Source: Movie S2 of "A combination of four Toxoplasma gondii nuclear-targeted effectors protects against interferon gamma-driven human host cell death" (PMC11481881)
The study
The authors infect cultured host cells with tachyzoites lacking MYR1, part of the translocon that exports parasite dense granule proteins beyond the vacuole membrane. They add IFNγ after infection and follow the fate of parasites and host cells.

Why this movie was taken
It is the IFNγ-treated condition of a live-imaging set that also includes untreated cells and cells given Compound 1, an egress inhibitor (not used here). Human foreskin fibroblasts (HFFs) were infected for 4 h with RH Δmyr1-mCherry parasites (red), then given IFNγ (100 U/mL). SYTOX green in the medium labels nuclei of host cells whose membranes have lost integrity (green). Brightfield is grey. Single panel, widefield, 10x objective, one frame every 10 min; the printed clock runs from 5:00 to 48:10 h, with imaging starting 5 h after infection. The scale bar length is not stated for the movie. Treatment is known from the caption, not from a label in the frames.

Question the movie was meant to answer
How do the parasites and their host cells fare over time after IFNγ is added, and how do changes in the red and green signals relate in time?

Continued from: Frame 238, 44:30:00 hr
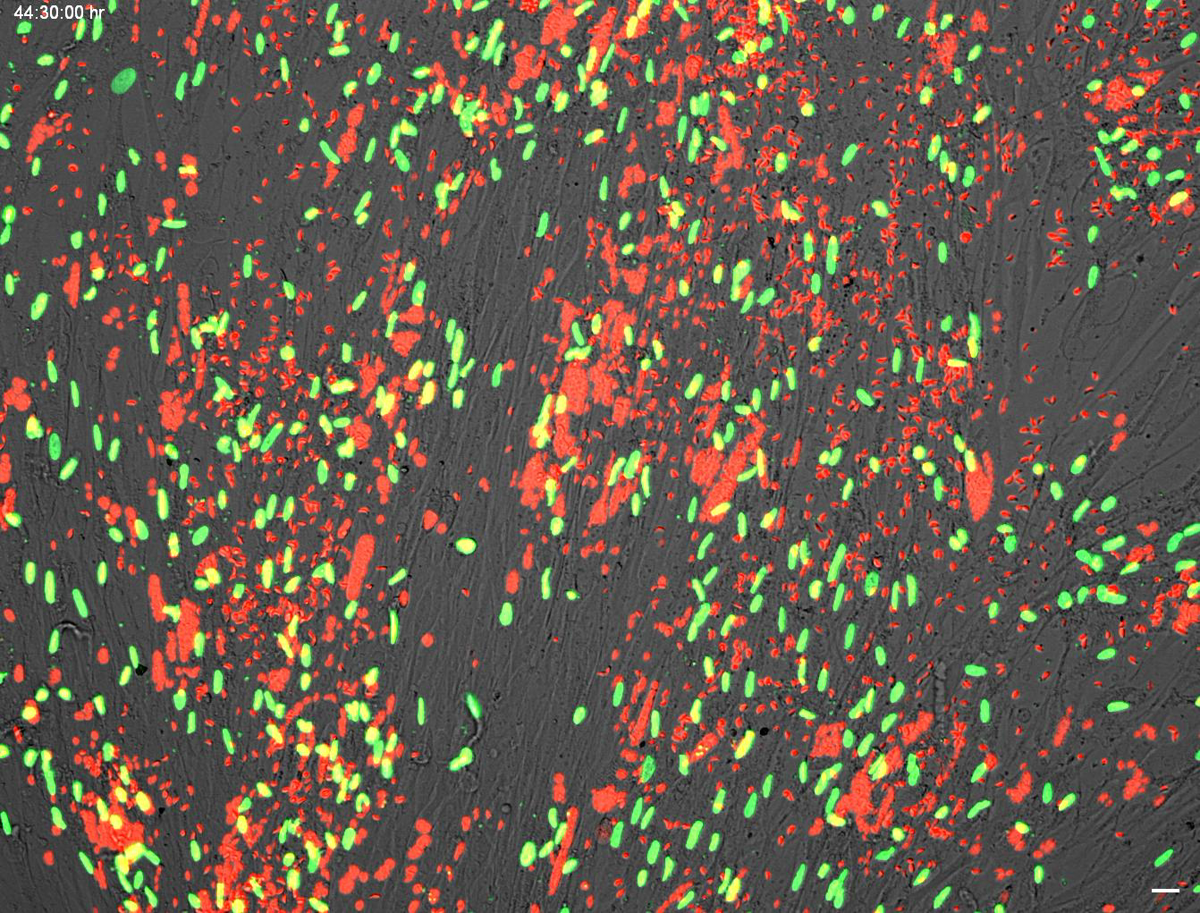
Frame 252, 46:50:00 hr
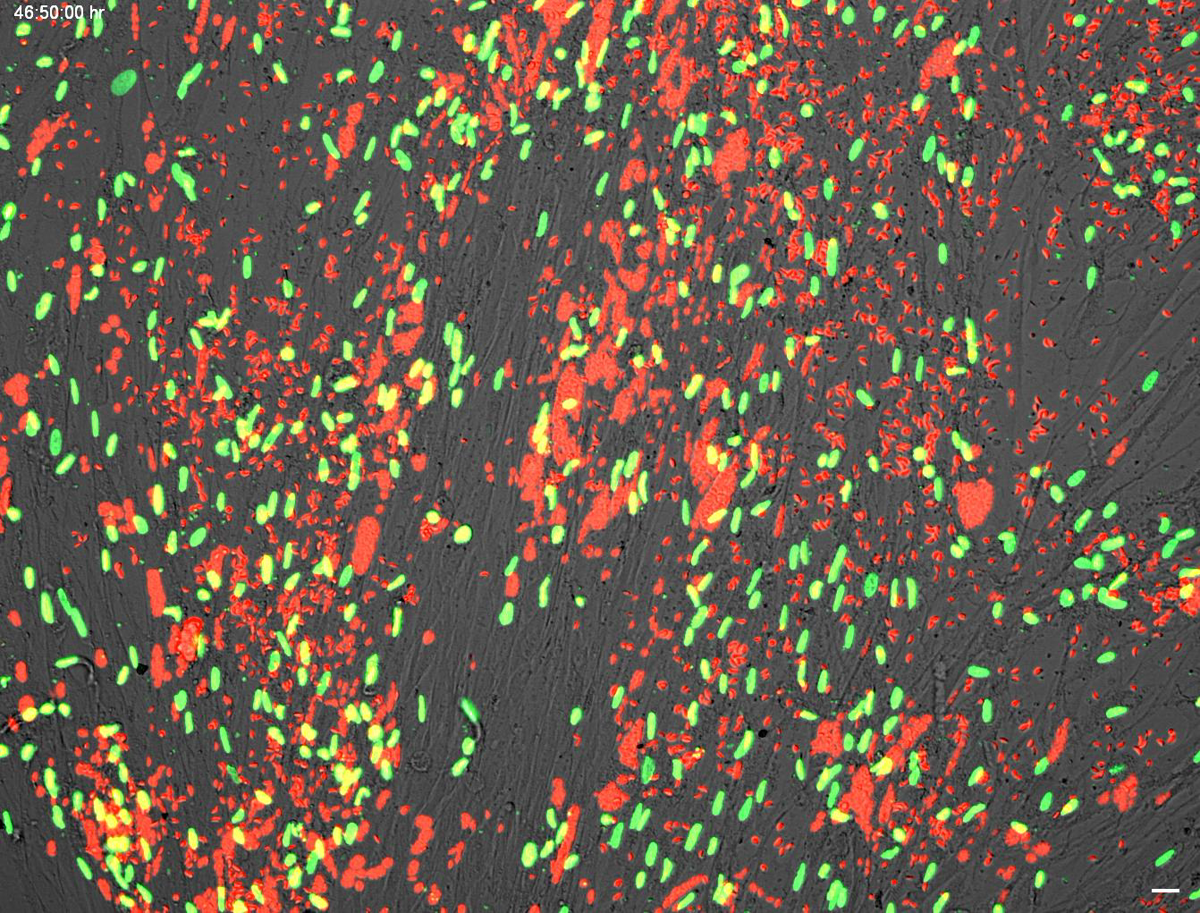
The infected fibroblasts now show two outcomes: some release their parasites abruptly, while others contract around a still-compact load. In the right-hand band a spindle-shaped mCherry mass shortened and widened between 44:30 and 45:20, and another near the upper edge rounded up by about 46:00. Both stayed dense to 46:50. Their hosts have probably lost tension or adhesion, which may precede lysis, but neither has a clearly attributable newly stained nucleus. A nucleus already SYTOX-positive at 44:30 at the edge of a central mass lay over that mass by 46:00, and the parasites stayed packed; it may be a dead neighbour carried there rather than their host.

In the upper-left sheet, by contrast, a mass compact at 45:50 had broken up at 46:00 as a broad nucleus first stained beside it. In the lower-left band another held until 46:10, was scattered at 46:20 and had a newly stained nucleus among its parasites at 46:30. Masses at the right margin also scattered.

Some deaths lack a large vacuole. One nucleus appeared broad and textured at 45:40 among already released parasites, then narrowed by 46:00. Another stained by 46:00 in the sparsely infected right-hand sheet, perhaps after invasion. Parasite-poor fibroblasts still largely exclude SYTOX.

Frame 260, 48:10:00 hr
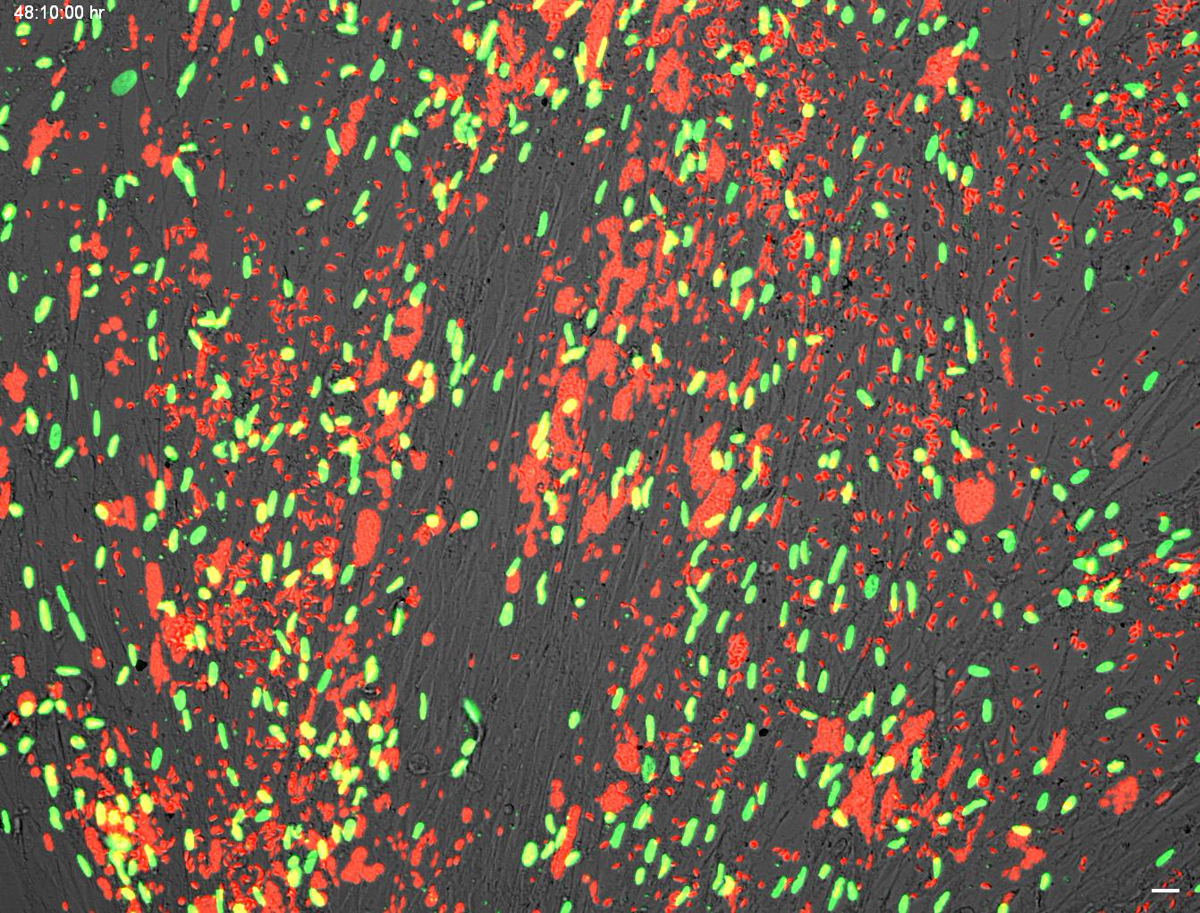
The infected fibroblasts end the recording still opening one by one, with host lysis tightly coupled to parasite release. A large mass in the right-hand band was compact at 47:10; at 47:20 most of it had dispersed as slim tachyzoites while a nucleus beside it was only faintly stained, and that nucleus was bright at 47:30. In the lower sheet a lobed mass compact at 47:10 had also opened at 47:20, beside a nucleus already bright. Egress slightly before or together with lysis fits, but dye-entry delay could hide the reverse order. The part of the first mass that stays packed may be a separate vacuole.

Contraction does not mean imminent rupture: the spindle-derived mass remains dense at 48:10, almost three hours after rounding, without a clearly attributable stained nucleus. Near the upper edge, another mass has widened into a ring, probably around its host's still-unstained nucleus.

Parasites therefore grew, dispersed and probably reinvaded under IFNγ, while host death stayed concentrated around infection and parasite-poor fibroblasts largely survived. About 460 nuclei are stained at the end, roughly twice the number in the untreated movie at the same hour, although the untreated parasites cover about two and a half times the area.

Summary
Tachyzoites divide inside vacuoles, then leave and rupture their host. Without MYR1 they cannot export the effectors that silence IFNγ-induced transcription, so these fibroblasts should be able to mount that defence, although no marker reports it. At 5:00 about 120 small mCherry bodies lay in an almost entirely SYTOX-negative sheet. By 10:40 many were rounder and larger, probably through early division, and host death was rare. From about 15:20 to 24 h infected fibroblasts lysed in a first wave: SYTOX-positive nuclei passed ninety by 21:40 and reached about 130 by 23:30, as vacuoles scattered into slim, separate parasites. Some parasites probably reinvaded, because plump, then lobed bodies filled new areas. Death kept the same pace, over twenty nuclei an hour, to about 220 at 28:10 and nearly 300 at 31:20. After about 34 h the net gain fell to roughly half that, ending near 460, yet vacuoles kept enlarging and opening asynchronously to 48:10. Parasite-poor fibroblasts, notably the central strip, largely stayed SYTOX-negative.

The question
Largely answered. Under IFNγ, Δmyr1 parasites are not cleared: they grow, disperse and probably reinvade, while host death concentrates around infection. The usual order is release, then lysis: a compact vacuole scatters within one 10 min interval, and SYTOX appears in the same frame or 10 to 20 min later (18:00–18:30, 22:00–22:20, 34:30–34:50). Of 50 openings between about 15:20 and 26:30 that had a newly stained nucleus nearby, 30 showed first SYTOX in the opening frame or the next. A minority differ: some hosts contracted or took up SYTOX before the parasites separated (14:20–15:00, 20:10–20:40, 28:50–29:40), and some nuclei stained beside closed vacuoles (25:50, 36:20). Slow dye entry could still hide earlier leaks.

The untreated movie shows that this wave is early: at 21:40 it had about 3 stained nuclei, at 31:20 about 20, with most vacuoles large and closed. With Compound 1 plus IFNγ only about 9 nuclei were stained at 21:40 and about 40 at 48:10. So IFNγ probably hastens egress, and most host death depends on it, as reported for other early-egress settings (PMC10128063, PMC8789288). Each condition is one field, and Compound 1 also slows growth (PMC8789288) and prevents spread.

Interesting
1. A second kind of death seems not to need egress. A few hosts here rounded up or ballooned around their parasites before release, and with Compound 1 plus IFNγ some infected cells contract, then stain, with parasites still inside, while total mCherry area falls by more than half after about 28 h. Loss of TgIST and TgNSM export may permit necroptosis (PMC10128063). Confidence is moderate, since Compound 1 could itself stress cells. Necroptosis inhibitors or MLKL loss, with Compound 1, would test it.

2. Stained nuclei eventually outnumbered the initial mCherry bodies almost fourfold, and exceeded the untreated total about twofold despite far fewer parasites. Each release probably seeds many small infections that again end early, so IFNγ costs more hosts per parasite. Some nuclei stained among only sparse parasites, so failed invasions or bystander signals may add to this. Blocking reinvasion, or tracking cells that parasites touch or inject without settling, would separate these.

3. First-wave vacuoles mostly opened while small, by about 24 h, whereas later parasites formed much larger masses, some still compact at 48:10, and one host probably contracted from about 44:30 without evident lysis. IFNγ pressure may wane, or several parasites may share a host. In several masses flanked by long-dead nuclei, a fresh nucleus stained only when the mass opened, so those dead nuclei were probably neighbours. A host membrane marker, a STAT1 reporter and renewed IFNγ would decide.

